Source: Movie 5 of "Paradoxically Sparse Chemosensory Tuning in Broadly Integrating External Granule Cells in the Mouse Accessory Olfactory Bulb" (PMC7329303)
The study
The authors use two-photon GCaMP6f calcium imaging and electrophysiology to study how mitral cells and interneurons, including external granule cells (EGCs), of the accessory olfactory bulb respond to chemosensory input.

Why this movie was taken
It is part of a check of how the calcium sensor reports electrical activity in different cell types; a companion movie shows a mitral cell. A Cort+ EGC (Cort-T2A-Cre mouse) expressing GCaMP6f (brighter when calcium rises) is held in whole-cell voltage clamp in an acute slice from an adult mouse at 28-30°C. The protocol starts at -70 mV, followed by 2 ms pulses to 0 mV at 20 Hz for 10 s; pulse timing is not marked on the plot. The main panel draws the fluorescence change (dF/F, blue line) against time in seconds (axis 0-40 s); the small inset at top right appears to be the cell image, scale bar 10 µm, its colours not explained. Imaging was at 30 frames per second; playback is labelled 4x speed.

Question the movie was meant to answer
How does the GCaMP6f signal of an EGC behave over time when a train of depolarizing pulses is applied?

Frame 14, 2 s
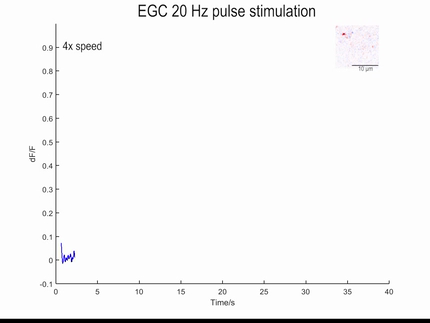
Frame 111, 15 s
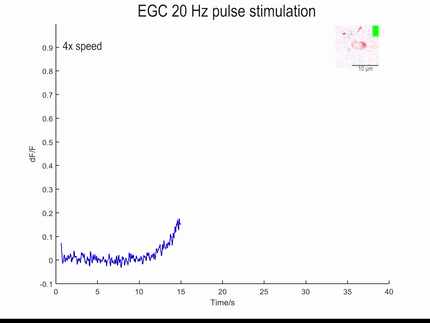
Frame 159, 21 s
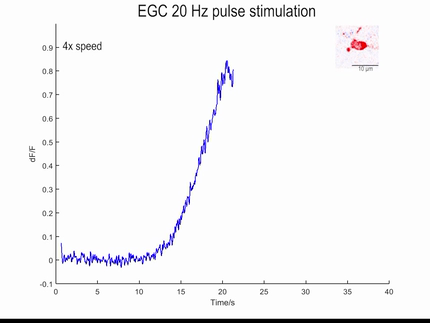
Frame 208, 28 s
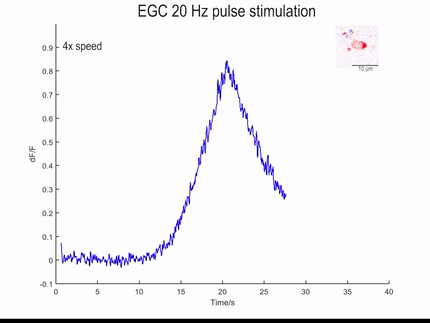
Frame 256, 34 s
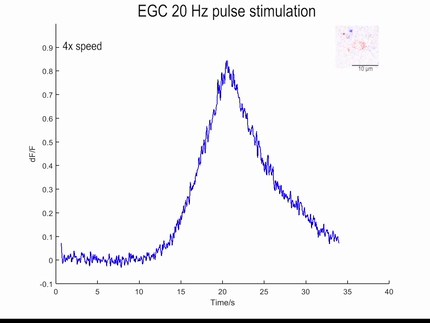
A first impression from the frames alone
A thin process leads the soma and clears far faster. Seen: this structure is distinct at 15-16 s while the soma is still faint, and fades soon after the marker stops (half gone within about 1.5 s, nearly absent by 26 s) while the soma stays bright. Established: thin dendrites load and clear faster because of high surface-to-volume ratio. Inference: if it belongs to this EGC, one cell holds two calcium clocks, a dendritic one that follows the train and a somatic one that integrates it. Dendritic GABA release could then end well before the soma recovers. If it belongs to another cell, the clamped EGC may be driving or accompanying activity in a neighbour. No connection is visible.

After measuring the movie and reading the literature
Thin process beside neuron clears calcium faster
In a voltage-clamped interneuron of the mouse accessory olfactory bulb, calcium in one thin nearby process climbs more steeply and falls about three times faster than in the cell body, and three attached-looking processes of one other such cell also clear sooner than their cell body; an attached process of the first cell does not clearly do so.

Not testable from this material: whether the process belongs to the clamped cell (no dye fill), its true dF/F (no baseline image), and whether GABA release follows it.

An external granule cell of the accessory olfactory bulb is depolarized twenty times a second for ten seconds. Its cell body fills with calcium slowly and empties slowly. The first reader saw a thin process beside it fill sooner and empty much sooner, and the pixels bear this out. The inset is false colour, but its unsaturated soma pixels follow the plotted dF/F (half-decay 24.7 vs 24.9 s). On that scale the process reaches half its peak at 15.3 s against 17.4 s, loses half within 1.5 s of train end against 4.2 s, and decays with a constant of 2.3 against 6.0 s. At one soma level the process is bright on the way up and nearly dark on the way down, so a display curve cannot explain it. Lateral drift does not either.

Several measurements narrow the claim. The first detectable rise is simultaneous. The soma's right cap is as bright as the process from the start, and its long persistence is partly clipping. Of three non-soma structures in this movie only one is clearly fast: a faint process contiguous with the soma has a soma-like decay constant (6.4 s, noisy), and a small round blob is slower than the soma. The process points at a stub on the soma, yet the stub has soma kinetics, and the ridge between them is faint enough to be blur.

Elsewhere, one other granule cell (Movie 6, loose-seal, no dialysis) has three attached-looking processes; 3 of 3 are at 6-8% of peak at 18.1 s while the plotted soma is near 55%. Their rise is not measurably earlier. In one mitral cell (Movie 4), 4 of 4 dendrite regions decay faster than the plotted trace, but only by 0.2-0.9 s; most of what the eye sees there is clipping.

The likely reason is ordinary: thin neurites load and clear calcium faster than a bulky soma. A review says so for pyramidal cells, and main-bulb granule cells show faster dendritic than somatic GCaMP signals, the nearest known result. But mitral tufts in the accessory bulb hold calcium very long and granule spines extrude it slowly, so the mechanism is an inference. The source passages and Figures 4 and 6 show no compartment comparison.

What remains is a small new case of a known kind: two granule cells, each with at least one faster-clearing process, ownership unproven in the first. That GABA release ends before the soma recovers is untested.

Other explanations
1. Process of another cell recruited by or accompanying the clamped EGC (about 18%). For: faint bridge, soma-like stub, a contiguous process with different kinetics, no dye fill. Against: Cre-restricted sensor, timing locked to the train, alignment with the soma, EGC output thought to be inhibitory, similar fast decay in Movie 6.
2. Display clipping or colour map as full cause (about 3%). Against: unsaturated pixels, soma interior matches plotted dF/F, hysteresis. For: it does explain the right cap and most of the apparent contrast in Movie 4 (dendrites +1.1 to +1.8 s; plotted dF/F +2.0 s; clipped soma display +4.8 s).
3. Focus drift or movement (about 5%). Against: soma rows and blob hold within about 0.7 px, the process dims in place, the nearby blue patch first appears at 27.7 s. For: that patch shows something did change near the process late on; a pure z-shift cannot be excluded in one plane.
4. Dialysis slowing the soma (contributor, not exclusive). The paper warns that whole-cell recording disrupts buffering. Movie 6 is loose-seal and keeps the ordering.
5. Influx ending earlier in the process (about 4%). Against: the process peaks at 20.3 s, the soma at 20.7 s. In Movie 6 this is not excluded: the processes peak at 14.2-14.8 s, before the soma plot's maximum near 16.6 s, while spiking was irregular.

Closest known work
Nearest: PMC4937346 (opened by keyword): main olfactory bulb granule cells, GCaMP in vivo; principal components of odour responses were 'systematically faster' for dendrites than for somata. Same: GABAergic bulb interneuron, GCaMP, dendrite faster. Left as new: an accessory-bulb EGC, soma and process side by side in one field, under direct depolarization.
PMC6664352 (opened): review; soma decay expected longer than proximal apical dendrite, about 150% in one estimate. Same direction, smaller ratio.
PMC2034355 (opened): spines about twice as fast as dendrites; surface-to-volume plus low buffer.
PMC9795003 (opened): cultured hippocampal neurons, calcium develops faster in dendrites.
Against a general rule: PMC4684409 (opened), AOB mitral tuft calcium decays extremely slowly after trains; PMC7701096 (opened), main-bulb granule spines extrude calcium slowly.
PMC6712203 (opened, keyword read): AOB interneuron electrophysiology; no hit on compartmental calcium.

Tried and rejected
Rejected as causes: clipping, static non-linearity (hysteresis), lateral drift (centroids, cross-profiles, date of the blue patch). Rejected from the claim: an earlier onset; a rule that all thin structures are fast (right process tau soma-like, blob slowest); a larger gap in EGCs than in mitral cells (2 vs 1 cells, unmatched stimuli). Not relied on: a distal-to-proximal half-rise gradient in the process (14.3 s far, 16.2 s near; few pixels, possible soma blur); the leaky-integrator fit (tau 3.2 s disagrees with 6.0 s). Soma display brightness in Movies 4 and 6 is saturated, so the plotted traces served as reference; those traces' regions are not stated. Movie 6 process signals are small (noise SD 5-9 on peaks of 83-107), and one process there is still at 0.58 at 17.4 s. The 10 um bar makes the soma only about 5 um, so no diameters were used. Axis or trace reading of Movie 6 failed in checks and was redone in a check. Movies 1-3 were not opened (population VNO stimulation).

